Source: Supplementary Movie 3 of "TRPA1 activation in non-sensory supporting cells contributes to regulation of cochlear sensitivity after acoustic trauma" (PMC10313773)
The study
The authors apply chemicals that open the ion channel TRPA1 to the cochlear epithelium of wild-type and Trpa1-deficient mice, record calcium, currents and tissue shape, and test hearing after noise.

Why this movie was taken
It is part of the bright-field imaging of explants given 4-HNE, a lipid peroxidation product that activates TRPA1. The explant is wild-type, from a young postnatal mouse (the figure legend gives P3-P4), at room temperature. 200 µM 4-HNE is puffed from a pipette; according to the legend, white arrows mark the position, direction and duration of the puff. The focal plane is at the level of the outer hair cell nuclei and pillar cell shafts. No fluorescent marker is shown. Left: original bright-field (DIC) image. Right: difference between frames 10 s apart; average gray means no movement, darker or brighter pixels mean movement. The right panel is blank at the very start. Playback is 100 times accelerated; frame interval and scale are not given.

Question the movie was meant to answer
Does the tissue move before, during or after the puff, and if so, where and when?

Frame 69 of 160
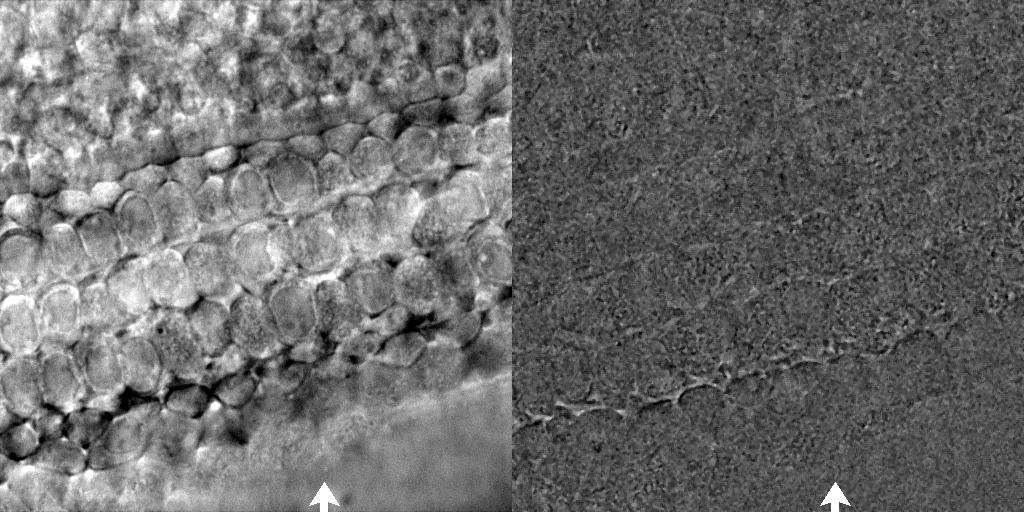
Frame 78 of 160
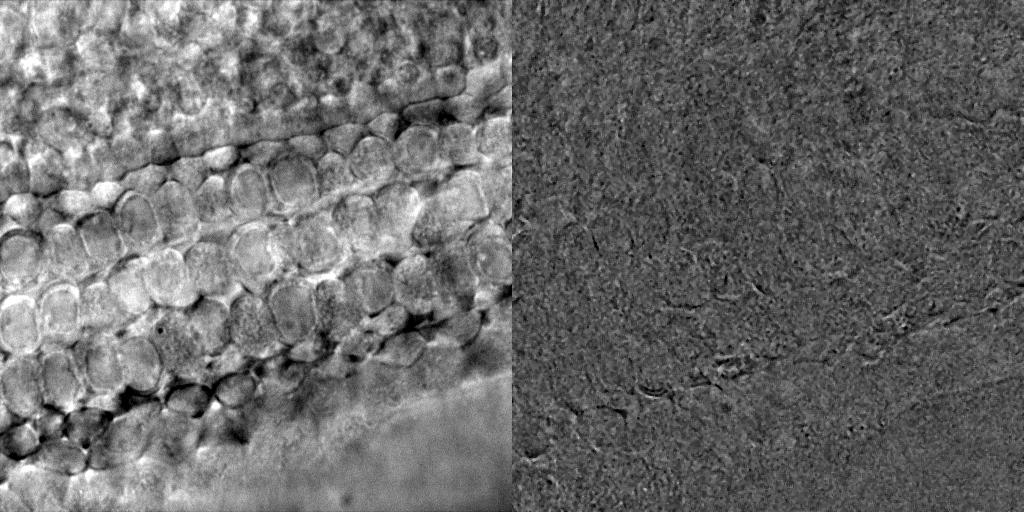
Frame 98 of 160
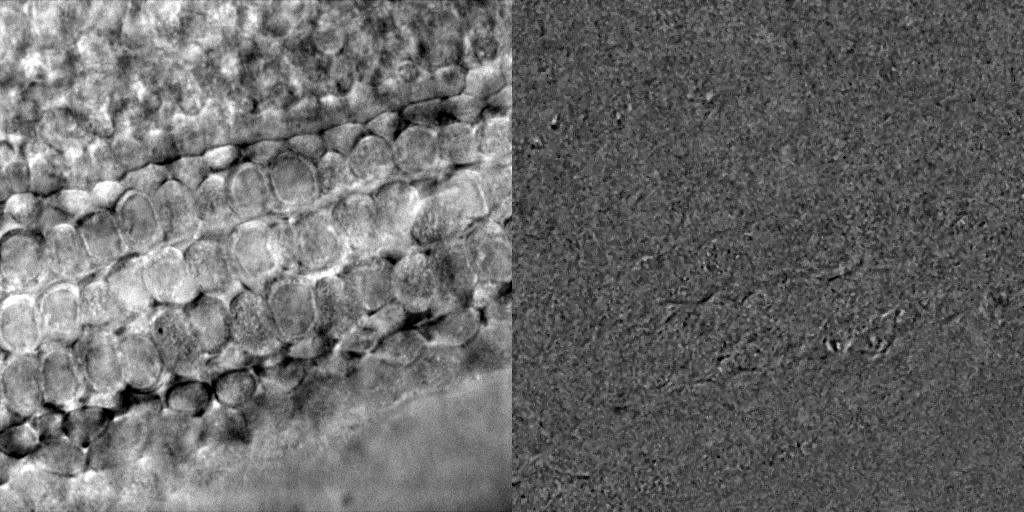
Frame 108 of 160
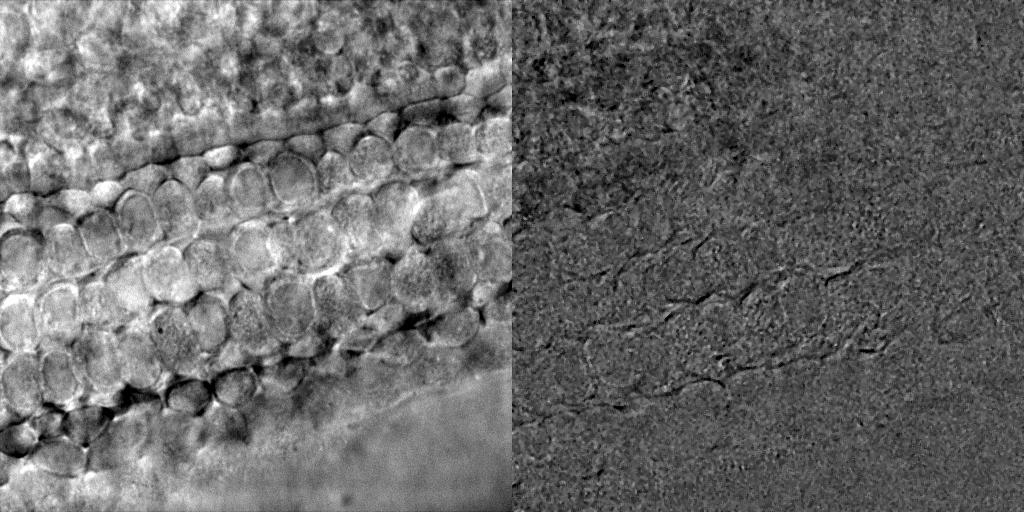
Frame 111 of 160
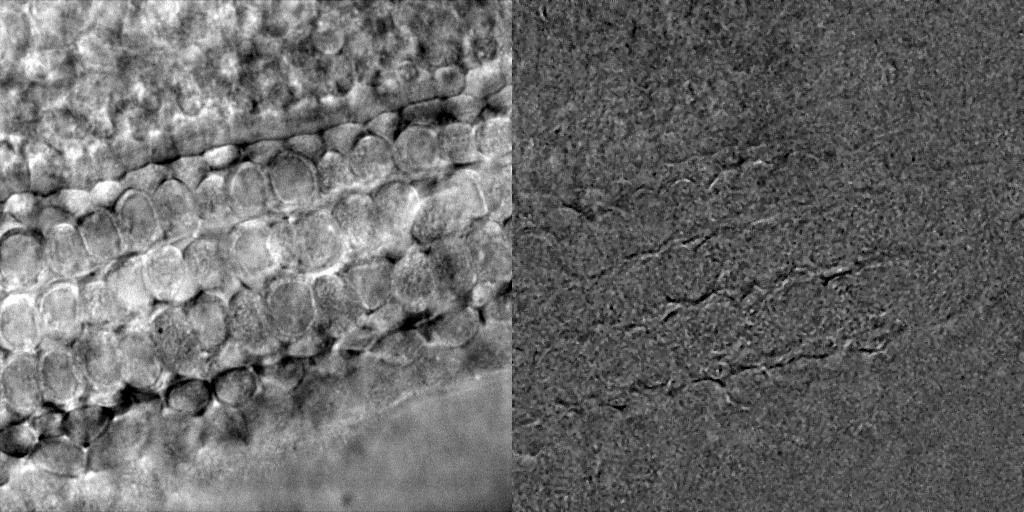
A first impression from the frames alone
Whole-scaffold medial movement accelerates after the puff has ended. Seen: the return that starts when the puff ends (about frame 71) is weak at 78. By 82 edges outline cells in every row, and strong edges remain in the outer rows at 87. Established: passive elastic recoil should be fastest when the load is removed. Inference: a late acceleration suggests a delayed active process, such as calcium-dependent shortening of pillar and Deiters' cells after TRPA1 opening. Covalent activation by 4-HNE could outlast the flow. The movement coincides with a Kölliker's organ darkening, so a shared signal is also possible.

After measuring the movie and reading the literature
All hair cell rows slip inward after puff
After the chemical puff ended, the outer hair cell rows began to close up at once and steadily; the later speeding-up is an extra inward slip of about 0.1 micrometre shared by all rows, which follows a darkening of the neighbouring Kölliker's organ, although that link rests on three events.

The tests that would settle cause (vehicle puff, Trpa1-deficient tissue, calcium-free medium) cannot be run from these movies. The link to Kölliker's organ weakens when the event in question is left out.

The observation is right. The puff arrow is on in frames 31-70. Tracking of the unsubtracted image recovers known shifts and shows the first outer hair cell row almost still at 70-78, then moving medially at 0.09-0.10 px/frame to frame 86. All 32 of 32 band-tiles accelerate the same way, in one explant. The slip is small, 0.11 µm for the IHC/pillar band, and only just beyond quiet fluctuations.

It is not a late phase of the closing of the outer rows. The gaps between the three rows start to shrink at puff end and keep a near-constant rate through frame 90. The gap that closes faster at 78-86 is that between Kölliker's organ and the IHC/pillar band. Kölliker's organ itself stays put and sharpness is smooth, which argues against stage or focus drift.

Three of the four largest Kölliker's organ darkenings are followed within six frames by a medial peak of the first row (42 to 46, 81 to 84, 108 to 113). But this is 3 of 10 darkenings in all, and 2 of 5 row peaks follow none. The first-row correlation, 0.53 at a lag of 3 frames, stays above all shifts without the event (0.43), but reaches only p = 0.058 without both late events and p = 0.22 before frame 72; for the IHC/pillar band it is lost (p = 0.33). In Movie 4, 1 of 4 medial optical events is followed by a clear pulse of pillar rows, and there is no acceleration after its puff.

Inner supporting cells of this age are known to shrink in Ca2+-dependent events visible in bright field (PMC7015667; PMC8871368). That such shrinkage pulls the rows is my inference. Delayed Deiters' cell shortening should close the row gaps faster, which is not seen. A pillar share is not excluded: band narrowing rises slightly at 78-86 and clearly at 104-109.

The source paper plots this peak (Fig. 6b), shows its frame (Fig. 6a, 190 s), and mentions late inward pulling and spontaneous contractions. Fig. 5 and Supplementary Fig. 4 show that Hensen's cell responses can be followed by Kölliker's organ waves, so the event may be spontaneous or relayed. The finding is real, largely in print and probably ordinary; what is added is the separation of a steady closing from a shared slip.

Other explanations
Delayed Ca2+-dependent shortening of Deiters' and pillar cells (first reader's main idea; about 15%). For: the paper shows it (Figs 6f, g, 7); Hensen's cell Ca2+ is high at 190 s; pillar band narrowing rises slightly at 78-86 (-0.016 to -0.023) and clearly at 104-109 (-0.065). Against: OHC row gaps, where Deiters' cells lie, do not close faster at 79-86; pillar narrowing of 0.02 px/frame is far below the 0.08 slip. Band edges are a proxy; individual cell diameters were not measured.

Contraction in the IHC/border cell strip, independent of Kölliker's organ (about 12%). For: this is where the gap closes. Against: the darkening precedes it. Not separable here.

Stage or focus drift, or a chance fluctuation (about 15%). For: size barely exceeds quiet fluctuations; frames 20-28 show near-uniform motion of all bands. Against: Kölliker's organ stays still at 78-88, rows move by different amounts, sharpness is smooth. Darkening could bias tracking inside Kölliker's organ.

Passive recoil alone (about 3% for the acceleration). For: row closing starts at frame 72. Against: it cannot restart inner rows that had stopped; also the Hensen border to OHC3 gap keeps widening after the puff (+0.01 to +0.03), so recoil is not complete as an account even of the steady part.

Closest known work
Nearest: PMC10313773 (source, opened). Same explant; it plots the peak, mentions late inward pulling and contractions from spontaneous waves. Left as new: displacement per row and the separation of a steady closing from a shared slip, in one explant.

PMC7015667 (opened, passages): Ca2+-dependent osmotic shrinkage (crenation) of inner supporting cells by intrinsic optical imaging. Same kind of optical event; no hair cell row displacement in the passages read.

PMC8871368 (opened, passages): TMEM16A-dependent volume changes of inner supporting cells seen as DIC intensity changes at P5-P7, described as a possible mechanical stimulus. Same kind of event; no row tracking in the passages read. It cites Tritsch et al. 2007, which I did not open.

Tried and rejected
Zero-lag correlation of mean Kölliker's organ intensity with row velocity: weak, -0.14 to 0.28; the lagged, high-pass version was adopted after looking (the null uses the same lag search). Leave-one-out versions weakened the link. Tile-by-tile mapping: inconsistent. Movie 4: first arrow detection failed, fixed; a jump near frame 200-201, probably a splice, was excluded; its medial events brighten rather than darken; only 1 of 4 is followed by clear row movement. Pillar width from band edges: small change at 78-86, larger at 104-113.

